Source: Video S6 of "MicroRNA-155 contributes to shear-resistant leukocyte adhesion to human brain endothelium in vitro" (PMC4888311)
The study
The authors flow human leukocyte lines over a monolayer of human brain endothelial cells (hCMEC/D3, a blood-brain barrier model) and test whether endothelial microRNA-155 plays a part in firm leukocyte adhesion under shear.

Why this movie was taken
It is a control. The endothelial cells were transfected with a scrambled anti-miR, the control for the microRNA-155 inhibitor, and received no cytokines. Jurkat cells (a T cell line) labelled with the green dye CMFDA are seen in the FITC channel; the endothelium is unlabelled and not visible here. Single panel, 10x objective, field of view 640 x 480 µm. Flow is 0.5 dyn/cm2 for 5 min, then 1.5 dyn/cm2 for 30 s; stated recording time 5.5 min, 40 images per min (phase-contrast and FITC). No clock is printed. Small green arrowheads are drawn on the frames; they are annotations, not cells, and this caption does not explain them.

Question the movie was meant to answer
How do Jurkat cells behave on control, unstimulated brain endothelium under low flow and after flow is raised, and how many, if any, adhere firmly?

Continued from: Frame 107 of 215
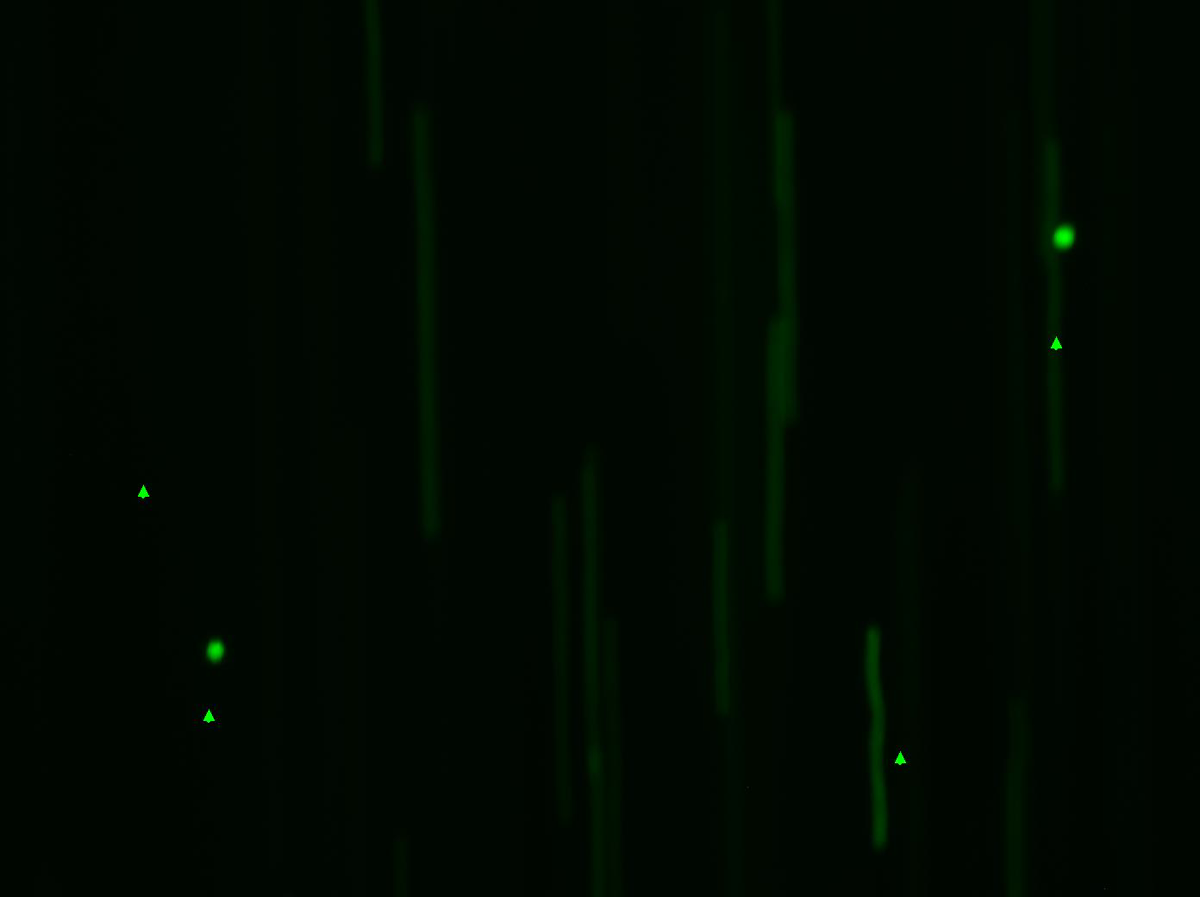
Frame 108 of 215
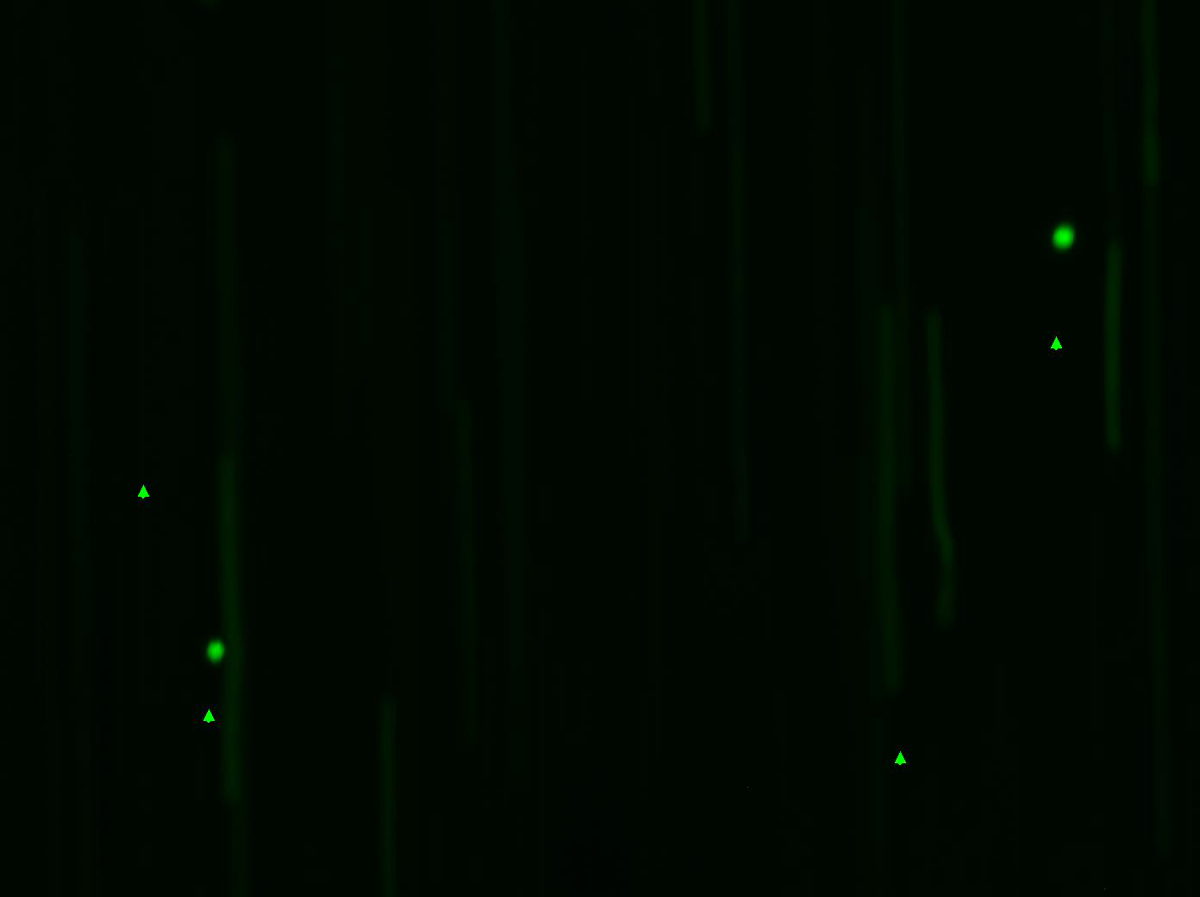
The two captured T cells keep their hold on the resting endothelium, now for about 13 s, each shifting by less than about 1 µm. A passing Jurkat cell leaves a broad, dim track less than a cell diameter to the side of one of them without dislodging it, so it probably travels above.

The cell with the wavy track has gone. At 160 µm/s it should have left the field, so it evidently did not arrest just downstream.

The preceding pair of tracks suggests cells are recorded for roughly 0.6 to 0.8 s of each interval. On that basis, two narrow new tracks, about 110 and 165 µm long, imply roughly 160 and 240 µm/s, fast enough for unbound cells near the wall. The longer one bends sideways by several micrometres with no bright spot, so that cell was deflected without an obvious pause, perhaps by monolayer relief or a fleeting contact. Basal ligand still stops very few cells, and no new one is captured.

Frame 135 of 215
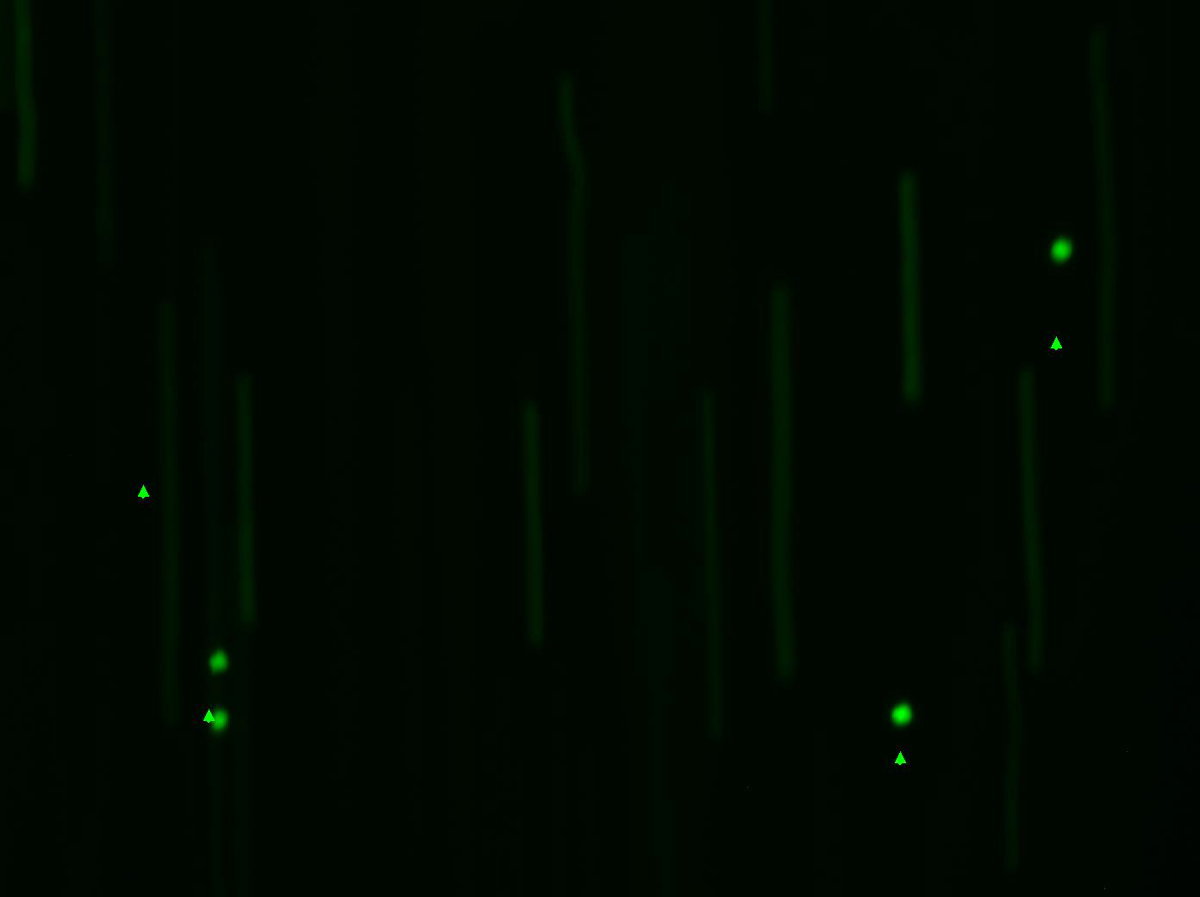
T cell capture on the resting endothelium continues: over about 40 s the number of slow or held cells doubles from two to four. The original pair has stayed bound for about 50 s, yet each has crept 5 to 7 µm downstream, roughly 0.15 µm/s. "Arrest" in the earlier notes was therefore too strict for these cells, unless stage drift contributes. Probably a few VLA-4 or LFA-1 bonds break upstream and re-form downstream under drag.

Both newcomers appear at about 194 s and differ in hold. One stops touching the downstream side of a bound cell, waits about 3 s within roughly 1 µm, then moves away in steps at about 4 µm/s. Its neighbour may have sheltered or caught it, and the bonds that followed were too few to stop it. The other slides about 12 µm in its first 3 s and then stays within 1 µm, so it brakes and holds alone.

Failed contacts are commoner than captures. At least seven cells stop for a single image and are gone 1.5 s later, three of them against a bound cell. Basal ligands thus support a range from brief tethers to slow creep, still untested at higher shear.

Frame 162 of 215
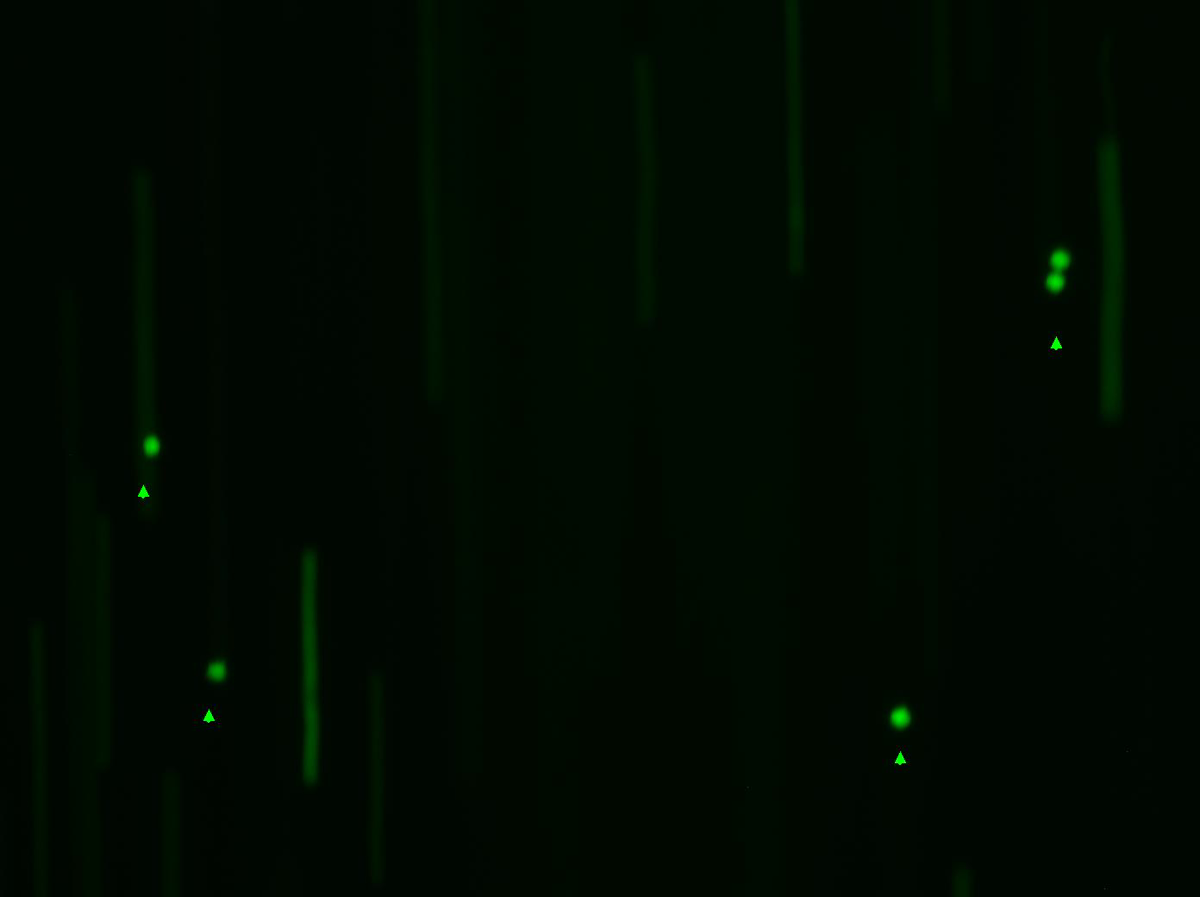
Capture is outpacing loss on the resting endothelium: over about 40 s one slow T cell is lost and two are gained, leaving five by about 231 s. The stepping cell disappears within about 3 s, between one image and the next, while still some 80 µm from the downstream edge. At a few µm/s it could not have rolled out, so it probably detached as its few bonds broke.

A new Jurkat cell settles alone at about 230 s and then moves less than 2 µm in 12 s. In the same seconds another arrives from upstream against a bound cell, lies beside it 1.5 s later and just downstream of it 1.5 s after that, still touching. The newcomer therefore slid around its neighbour and took the leading place, while the neighbour was carried about 3 to 4 µm downstream. Contact probably slowed it long enough for its own bonds to form, so such secondary capture may need little extra endothelial ligand.

Over the interval, one held cell creeps about 5 µm while another moves less than 2 µm, so uniform stage drift cannot explain the creep; bond turnover probably does. Cells now lie just upstream of all four arrowheads, which probably mark adherent cells or pairs. By the stated protocol, the shear rise is still about a minute away.

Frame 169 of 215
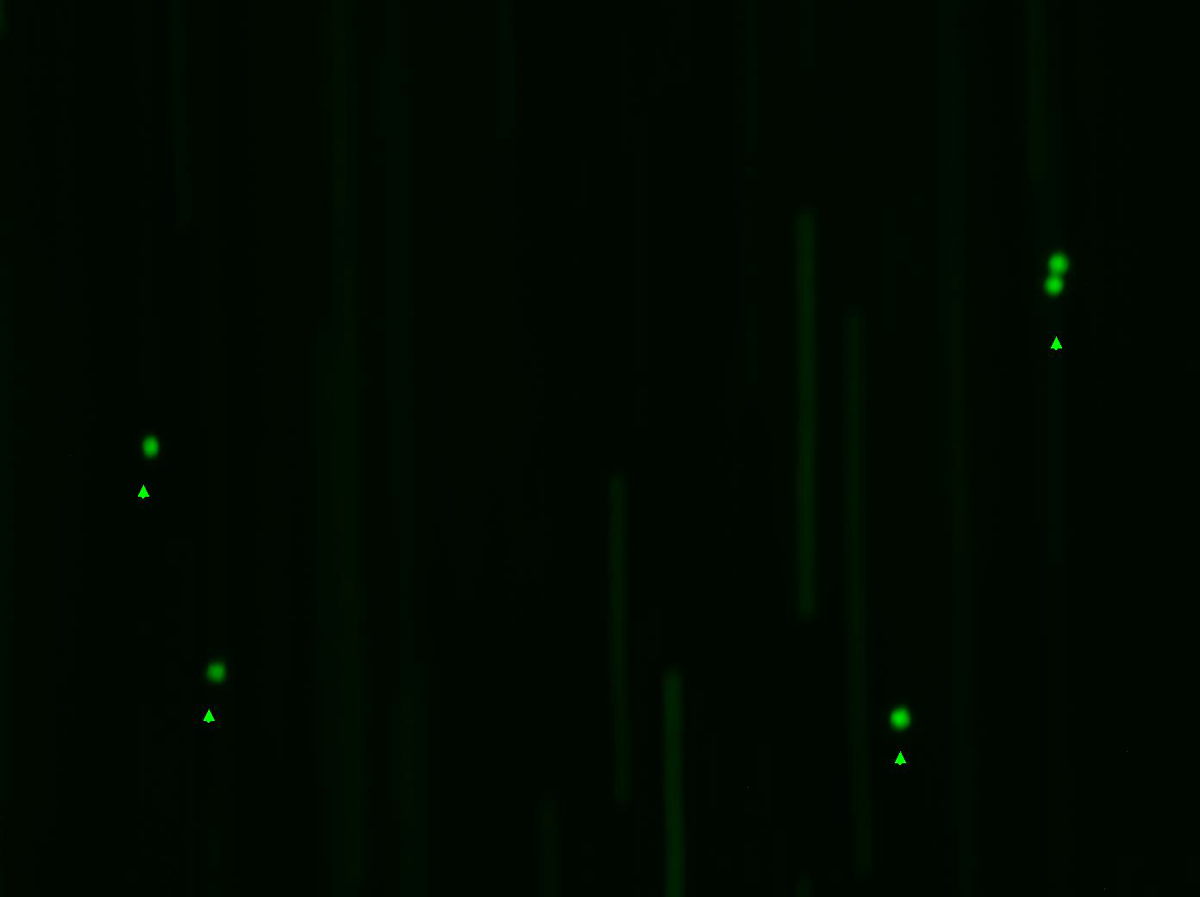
The resting endothelium keeps all five T cells through these 10.5 s and gains none. Three single cells stay within about 1 µm, whereas the touching pair creeps 2 to 3 µm downstream, roughly 0.2 µm/s, in contact and in the same order. Because the others barely move, this is not stage drift. The pair's bonds are probably turning over faster, perhaps because one cell pushes on the other or their patch of endothelium offers less ligand.

One passing Jurkat cell runs close alongside a single bound cell and swerves sideways there, leaving a broadened end to its track that suggests a brief slowdown. By the next image, 1.5 s later, no cell has joined its neighbour. Collision or a fleeting tether explains this, so contact with a bound cell does not guarantee secondary capture. The bound cell does not shift, so its adhesion tolerates such encounters. All five remain round, without visible spreading, under the nominal 0.5 dyn/cm2.

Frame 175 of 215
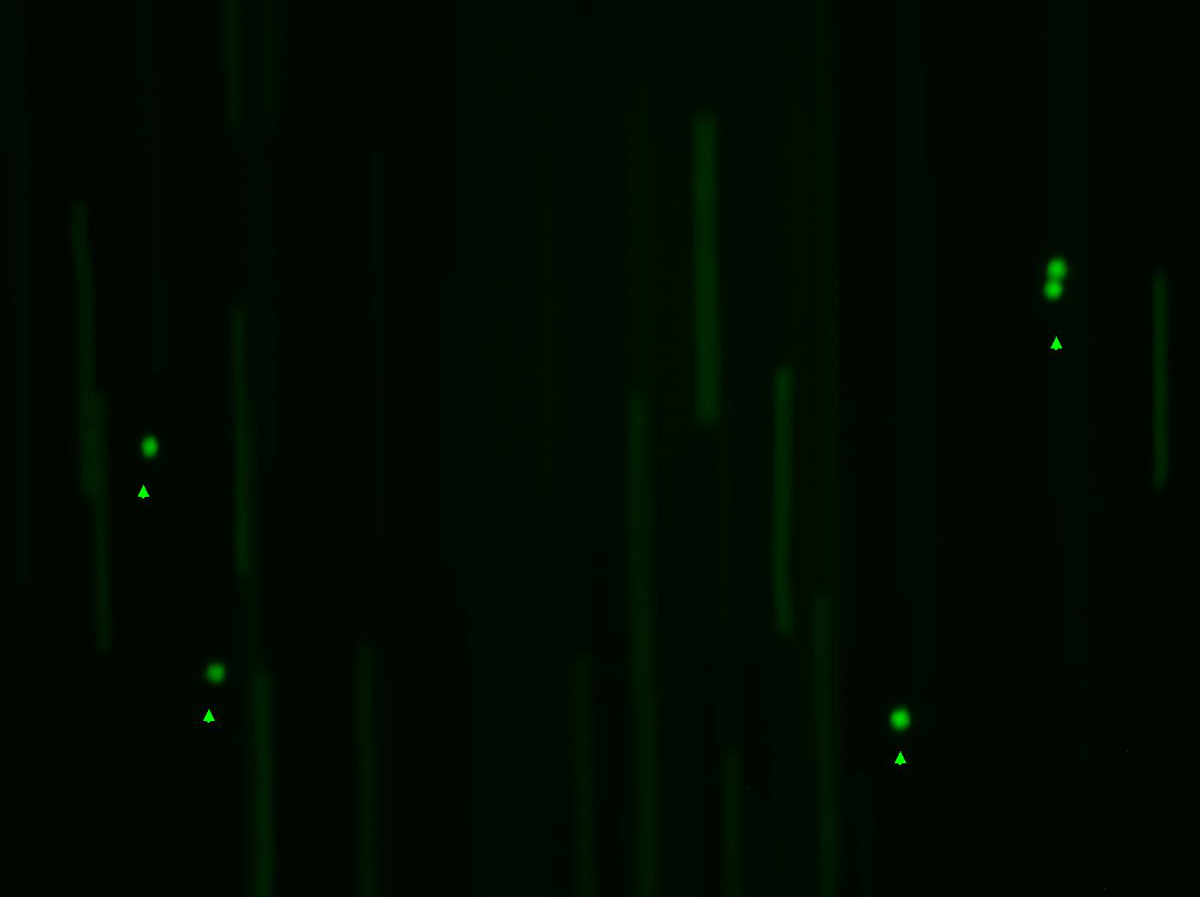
The resting endothelium still holds the same five T cells and adds none over these 9 s, with the shear rise nominally about 40 s away. The three single cells each stay within about 1 µm. The touching pair creeps another 2 to 3 µm downstream, roughly 0.3 µm/s, with its spacing and order unchanged. Creep persisting only in this pair again argues for local bond turnover, probably helped by the drag on two cells acting together on their adhesions.

Newcomers keep failing to bind. One Jurkat track ends within a cell diameter of a single bound cell, but 1.5 s later no cell is there and the bound cell has not moved. Another swerves about 6 µm sideways and back, roughly 30 µm from the nearest bound cell, so a collision with it is unlikely. A second track through much the same lane 1.5 s later also weaves, hinting at uneven monolayer relief, though fleeting tethers remain possible. Approaching the wall is still rarely enough for capture.

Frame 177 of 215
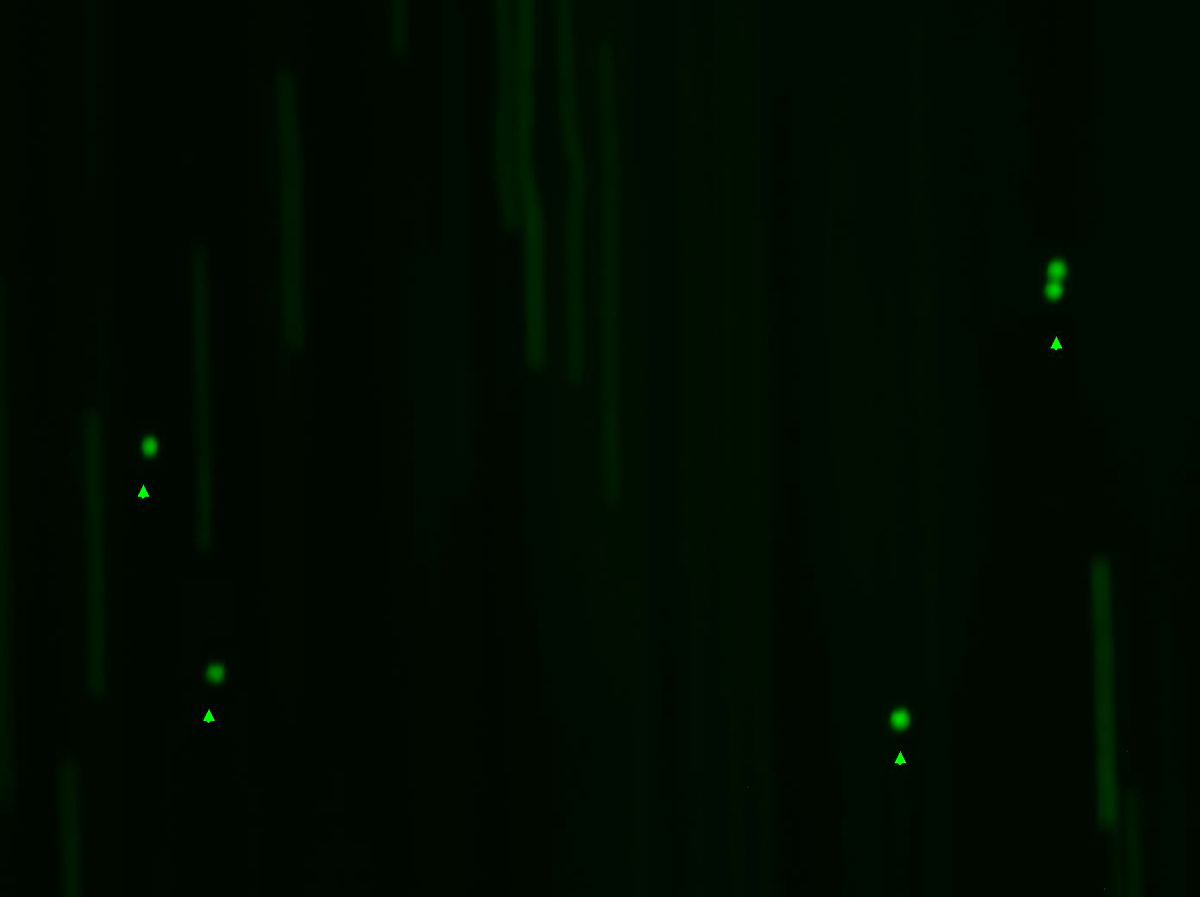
The resting endothelium keeps all five T cells over these 3 s and captures no more. The single cells do not visibly move, and the touching pair shifts by less than about 1 µm, which is too little to tell whether its slow creep has stopped.

The passing cells add a clue about the surface. Two successive Jurkat tracks, 1.5 s apart, bend several micrometres sideways at nearly the same place, far from any bound cell, and a neighbouring track bends the same way nearby. Repeated deflection at one site favours fixed relief of the unlabelled monolayer, such as a raised endothelial cell body, over independent fleeting tethers. The later track is brighter beyond its bend, so that cell may have slowed there or come into better focus, but none stays. Several complete tracks still span about 145 to 160 µm, within the earlier range, giving no sign yet of the shear rise.

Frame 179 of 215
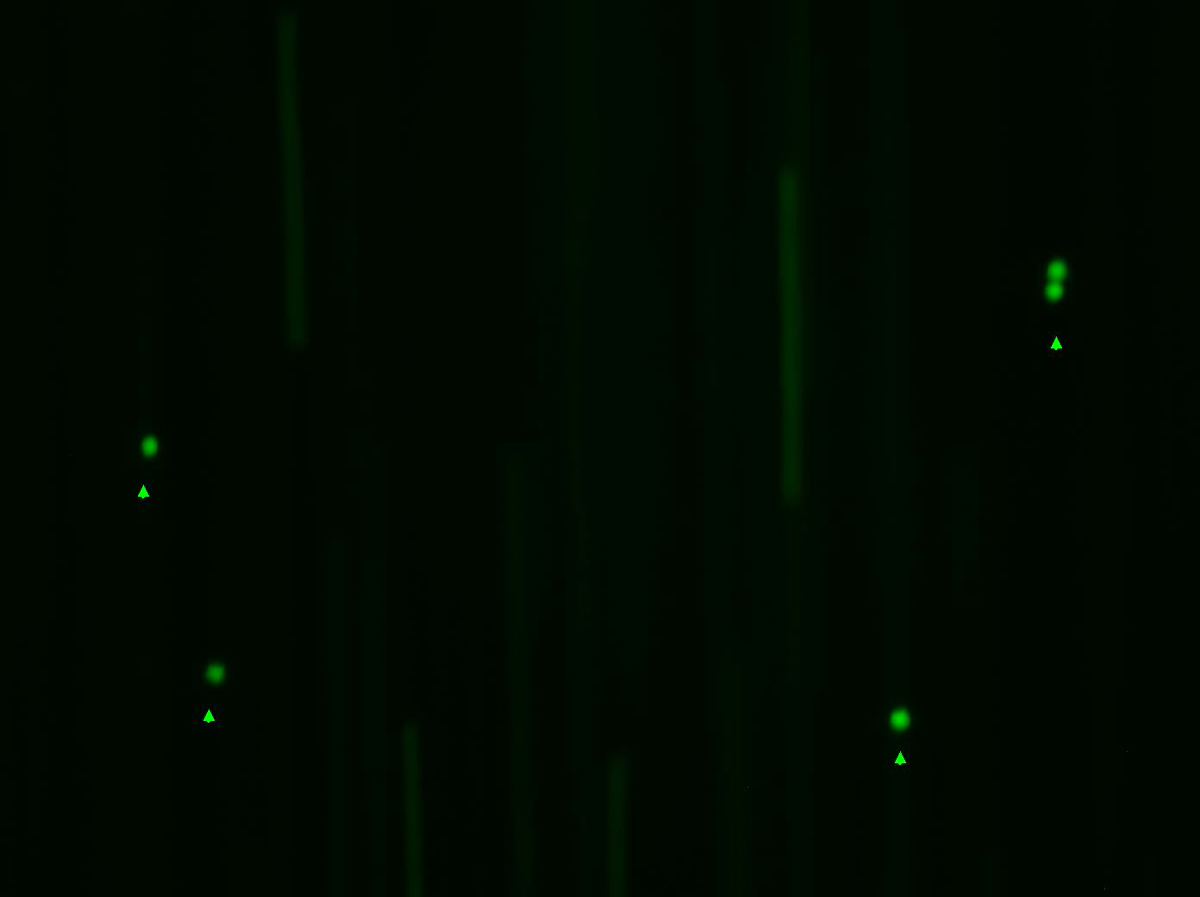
The five T cells captured on the resting endothelium hold through another 3 s, and none is added. No single cell visibly moves, and the touching pair shifts by less than about 1 µm. With the previous 3 s, that makes about 6 s of near-stillness, so the pair's creep may have slowed, as expected if its bonds turn over intermittently, although the change is close to what can be resolved.

The passing cells remain unbraked. A track about 150 µm long is followed 1.5 s later, in the same slightly tilted lane, by one starting about 375 µm further downstream. If this is one Jurkat cell, it travels at roughly 250 µm/s and is recorded for about 0.6 s per interval, which supports the earlier estimate. Two new tracks span about 180 µm, a little longer than their recent neighbours but far short of a threefold rise, so the higher shear has evidently not begun. No sharply defined cell now crosses the suspected relief site, leaving that idea untested.

